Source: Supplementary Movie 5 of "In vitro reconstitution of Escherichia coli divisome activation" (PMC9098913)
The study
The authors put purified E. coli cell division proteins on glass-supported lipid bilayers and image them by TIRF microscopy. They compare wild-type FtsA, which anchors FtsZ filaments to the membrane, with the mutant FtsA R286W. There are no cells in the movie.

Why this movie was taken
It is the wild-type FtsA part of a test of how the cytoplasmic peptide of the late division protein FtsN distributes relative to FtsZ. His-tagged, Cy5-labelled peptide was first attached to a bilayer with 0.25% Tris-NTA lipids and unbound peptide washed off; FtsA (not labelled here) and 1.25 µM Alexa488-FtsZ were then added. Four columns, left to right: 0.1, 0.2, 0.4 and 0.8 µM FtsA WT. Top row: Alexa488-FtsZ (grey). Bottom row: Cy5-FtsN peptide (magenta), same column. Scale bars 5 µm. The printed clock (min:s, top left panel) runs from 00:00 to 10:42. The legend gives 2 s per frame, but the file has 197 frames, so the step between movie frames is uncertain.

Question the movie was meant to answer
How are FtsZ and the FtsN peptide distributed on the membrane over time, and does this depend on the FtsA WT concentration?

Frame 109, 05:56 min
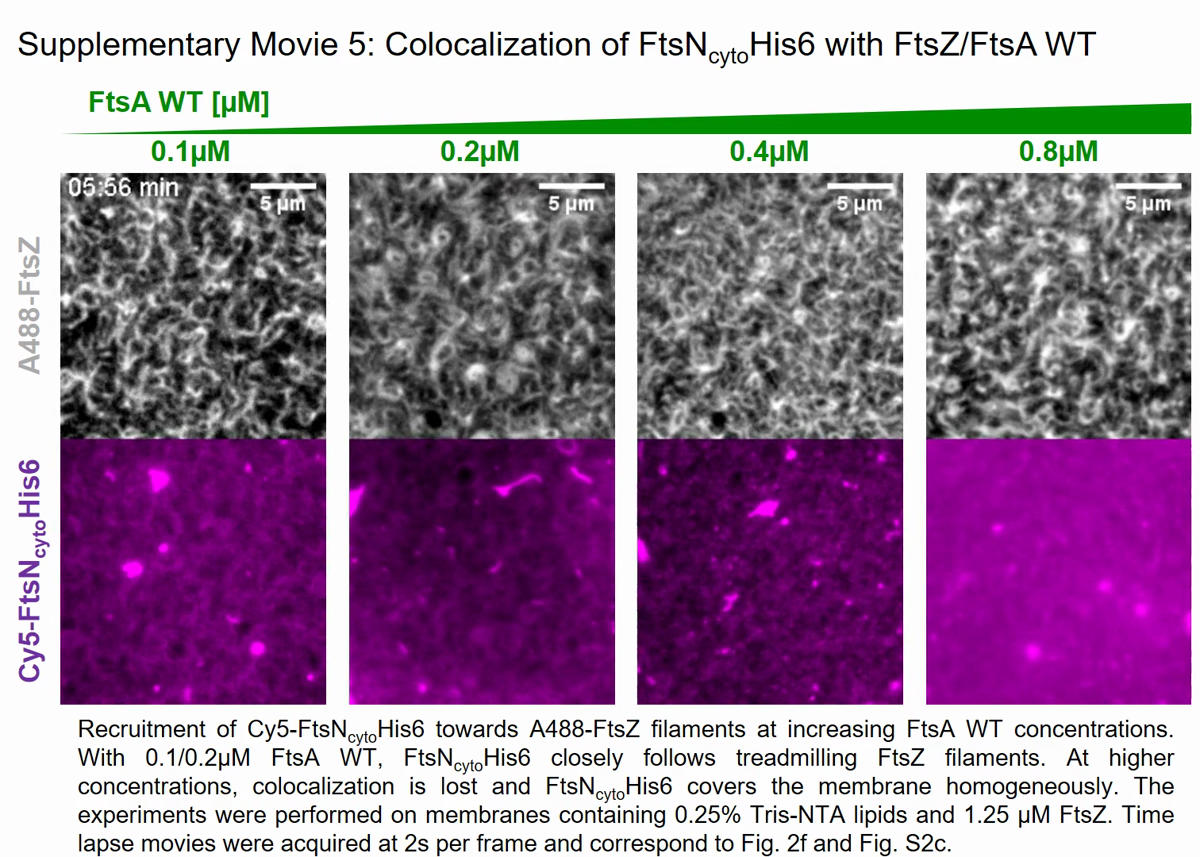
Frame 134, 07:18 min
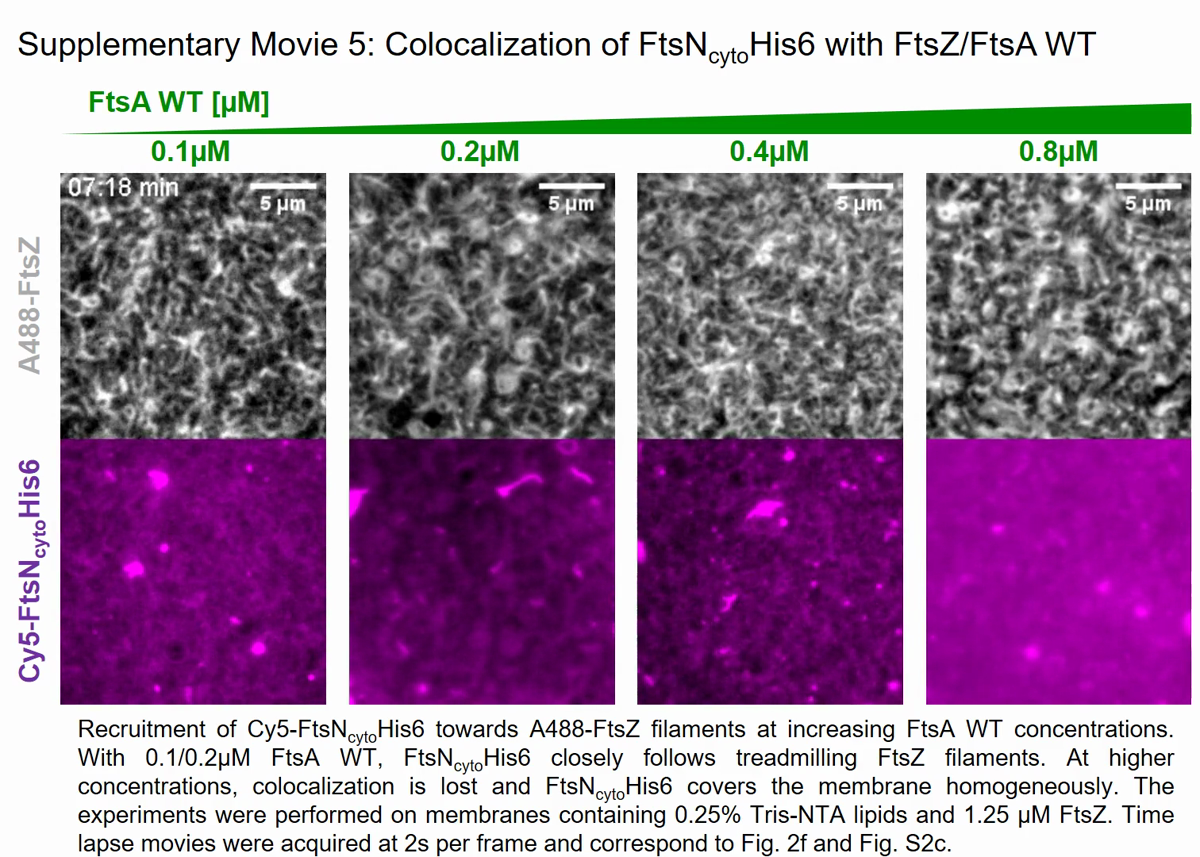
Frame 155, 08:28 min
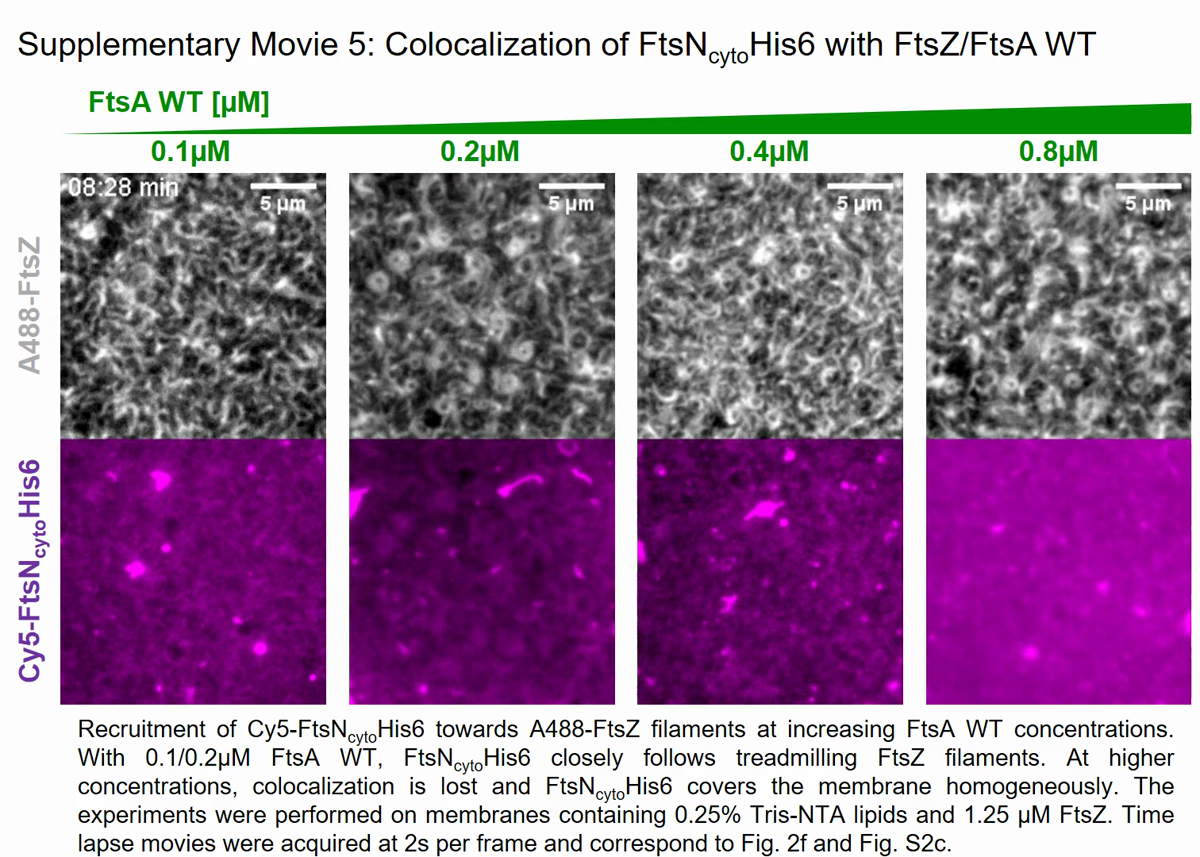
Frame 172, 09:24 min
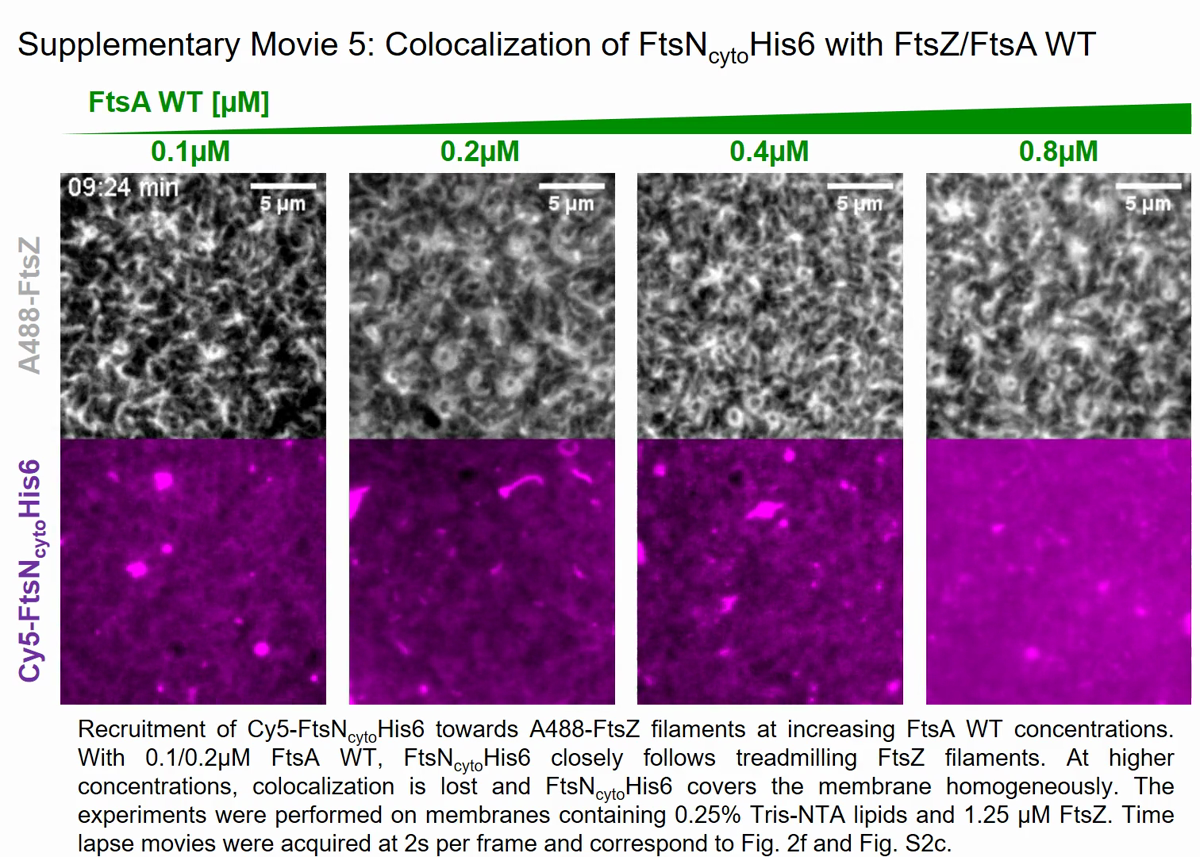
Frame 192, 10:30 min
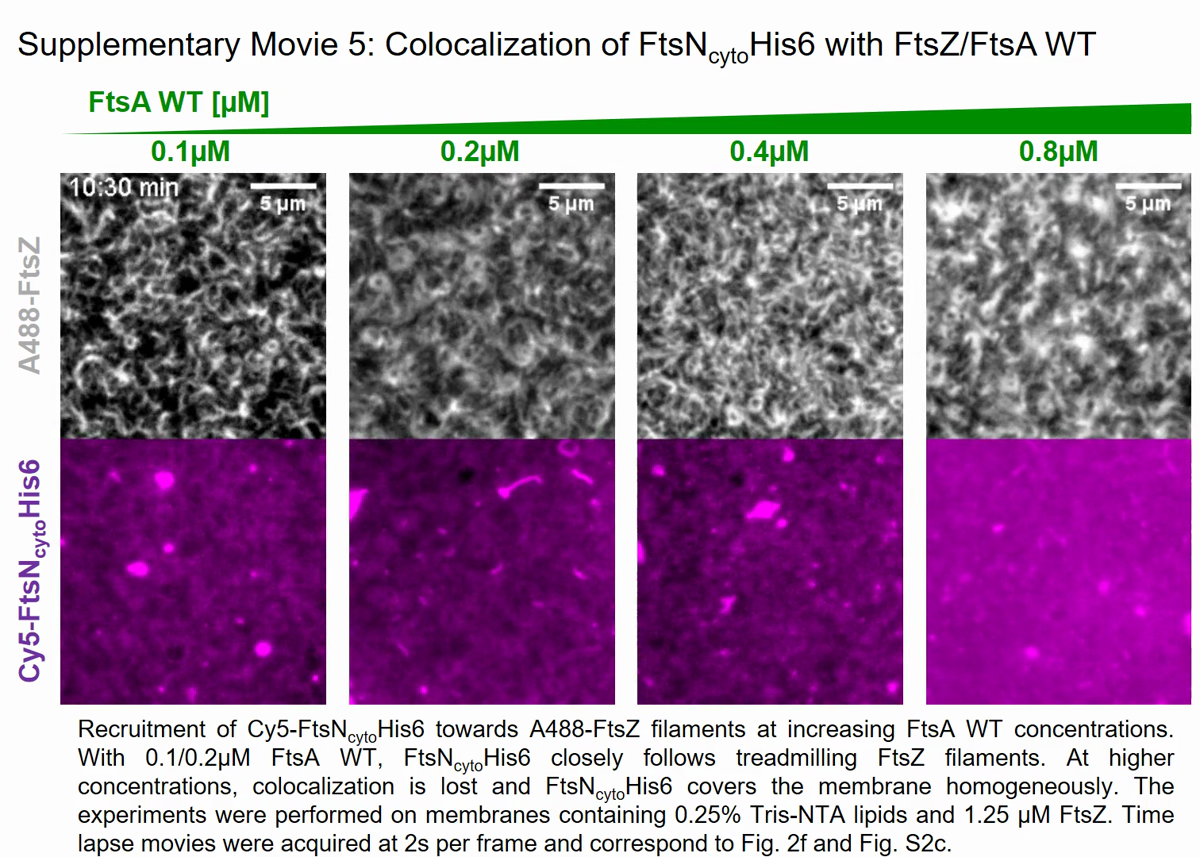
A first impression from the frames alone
FtsZ turnover slows progressively at the highest FtsA dose while its network coarsens. The frames show short strands, arcs and loops still rearranging until about 04:52. From about 05:56 the same bright clusters and gaps can be recognised from sheet to sheet, while the 0.1 µM network is replaced within a minute. The notes measured half-replacement times lengthening from about a minute to over two and a half minutes. The texture also changes from fine strands to blurred clusters. Treadmilling FtsZ at constant GTPase activity should not slow by itself. Inference: a dense, slowly exchanging FtsA layer, possibly with bound FtsN peptide, may come to hold filaments in place or promote lateral association. GTP depletion is less likely because the other columns stay active, although they are separate reactions.

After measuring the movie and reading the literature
FtsZ pattern locks in place as it coarsens
In one field at the highest dose of the anchor protein FtsA, with FtsN peptide on the membrane, the bacterial division filaments settle over ten minutes into a coarser, longer-lasting pattern, with no measurable slowing of growth-front motion along it.

First, the limits: the exact condition has one field, there is no time-matched start without peptide, and subunit exchange was not measured. Cause and mechanism are therefore untested.

When FtsZ and 0.8 µM wild-type FtsA are added to a membrane already carrying FtsN peptide, a fine mesh appears, coarsens and becomes harder to erase. The time for the pattern to lose half its similarity to itself grows from 48 s to 189 s by about five minutes, then exceeds the ~197 s lag limit, while its grain nearly doubles. This strong slowing is in one of four columns; two slow modestly and 0.1 µM speeds up, with 0.2 µM slower than 0.4 µM. It begins with assembly, before the frames first flagged. Drift, repeated frames, saturation and defocus do not account for it.

"Turnover" goes beyond what is seen. Pattern persistence and filament motion differ: a ring can stay put while filaments circulate. Growth fronts tracked in difference images move at 26 nm/s early and 29.5 nm/s late, with 644-700 tracks throughout, over a pattern whose static share rises from 0.67 to 0.91. The tracker has a floor: a synthetic 10 nm/s movie also reads 27 nm/s, but loses most of its tracks. So there is no measurable slowing of fronts, rather than proof of constant treadmilling; frame-to-frame change does fall (0.31 to 0.19).

Is the peptide responsible? All four R286W columns with peptide end more persistent, and tethered FtsA with peptide is frozen from the start. Wild-type FtsA at 0.8 µM without peptide reshuffles in 22-50 s, though it too slows late. Against: one R286W column is persistent without peptide, 0.4 µM with peptide barely differs from without, and FtsN-FtsZ overlap plateaus while slowing continues. Ageing or density remains a serious rival.

The source paper already states that FtsN peptide slows FtsZ reorganisation with both FtsAs, plotted at 0.4 µM, and sees no effect of FtsA dose on treadmilling velocity. Figs 1 and 2 were viewed; S2c and S2i were not available and may hold this case. The ZapA study reports the same form: gradual bundling over 15 minutes, slower rearrangement, unchanged treadmilling.

Verdict: a real observation, partly misnamed; a strong, gradual instance of a reported effect in one field. Start-up replicates with and without peptide, plus photobleaching recovery early and late, would decide.

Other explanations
1. Filament turnover or treadmilling itself slows (first reader's wording), ~15%. For: frame-to-frame change falls 0.31 to 0.19, a row kymograph shows near-vertical bands, the directed fraction (~0.6) lies between the 10 and 20 nm/s synthetic cases, and the speed reading has a floor. Against: speed 26 to 29.5 nm/s and 644-700 tracks, no trend downwards. Subunit exchange was not measured.
2. Peptide-independent ageing or rising density on an FtsA-saturated membrane, ~30%. For: Movie 1 at 0.8 µM doubles its half-time late without peptide; Movie 3 at 0.2 µM is persistent without peptide; density controls order. Against: Movie 1 at 0.8 µM stays at 22-29 s to about 10 min of recording. Display scaling prevents reading density.
3. Focus loss or fixed background, <5%. For: high-frequency share of the FtsZ image falls 0.30 to 0.08. Against: Cy5 spots do not broaden and small rings stay resolved.
4. GTP depletion, <2%. 4 mM GTP is stated for the FtsA-FtsZ assay; at textbook rates 1.25 µM FtsZ would need hours; front speed holds.
5. Acquisition or averaging differences: the paper applies a 4-frame walking average to its micrographs; if applied to the movies it could alter absolute speeds and link neighbouring frames, which the shuffled null does not test. It cannot make a trend unless it changed mid-movie.

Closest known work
Nearest: PMC9098913 (opened, source). Same proteins and metric; FtsN slows reorganisation. Differs: plotted at 0.4 µM, not followed with elapsed time.
PMC6917738 (opened in passages, ZapA). Same form: bundles widen and the effect grows over ~15 min to a steady state, autocorrelation ~4-fold slower, treadmilling velocity unchanged. Differs: ZapA is the crosslinker; with FtsZ and FtsA alone order stayed constant.
PMC10709145 (opened in passages). FtsZ density sets rings, bands or nematic order, with similar treadmilling speed at high density. Differs: FtsZ varied, FtsA constant.
PMC7613929 (not opened, abstract only): FtsN tail induces FtsA double filaments, a possible mechanism.
PMC6016244 (not opened, abstract only): dynamics largely vanish at high surface density of ZipA.
Left as new: the gradual time course and its size in one WT 0.8 µM + FtsN field.

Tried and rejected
Ring-displacement fit of difference-image correlations: fits well only at the shortest lag (23 to 34 nm/s at 0.8 µM, not falling); longer lags fit badly in most columns. Local image-correlation velocimetry: dominated by whole-pixel rounding and zero-lag overlap. Angular kymographs around eight candidate rings: diagonal stripes in only some, illustrative only. Side finding: FtsN-FtsZ correlation at 0.4 µM looked absent (about -0.05) but a peak of ~0.5 appears after shifting the channels, by roughly 6 px vertically and 17-20 px horizontally more than in other columns, so these movie panels appear misregistered. Effect on the paper's own analysis cannot be told; its Methods mention channel alignment.

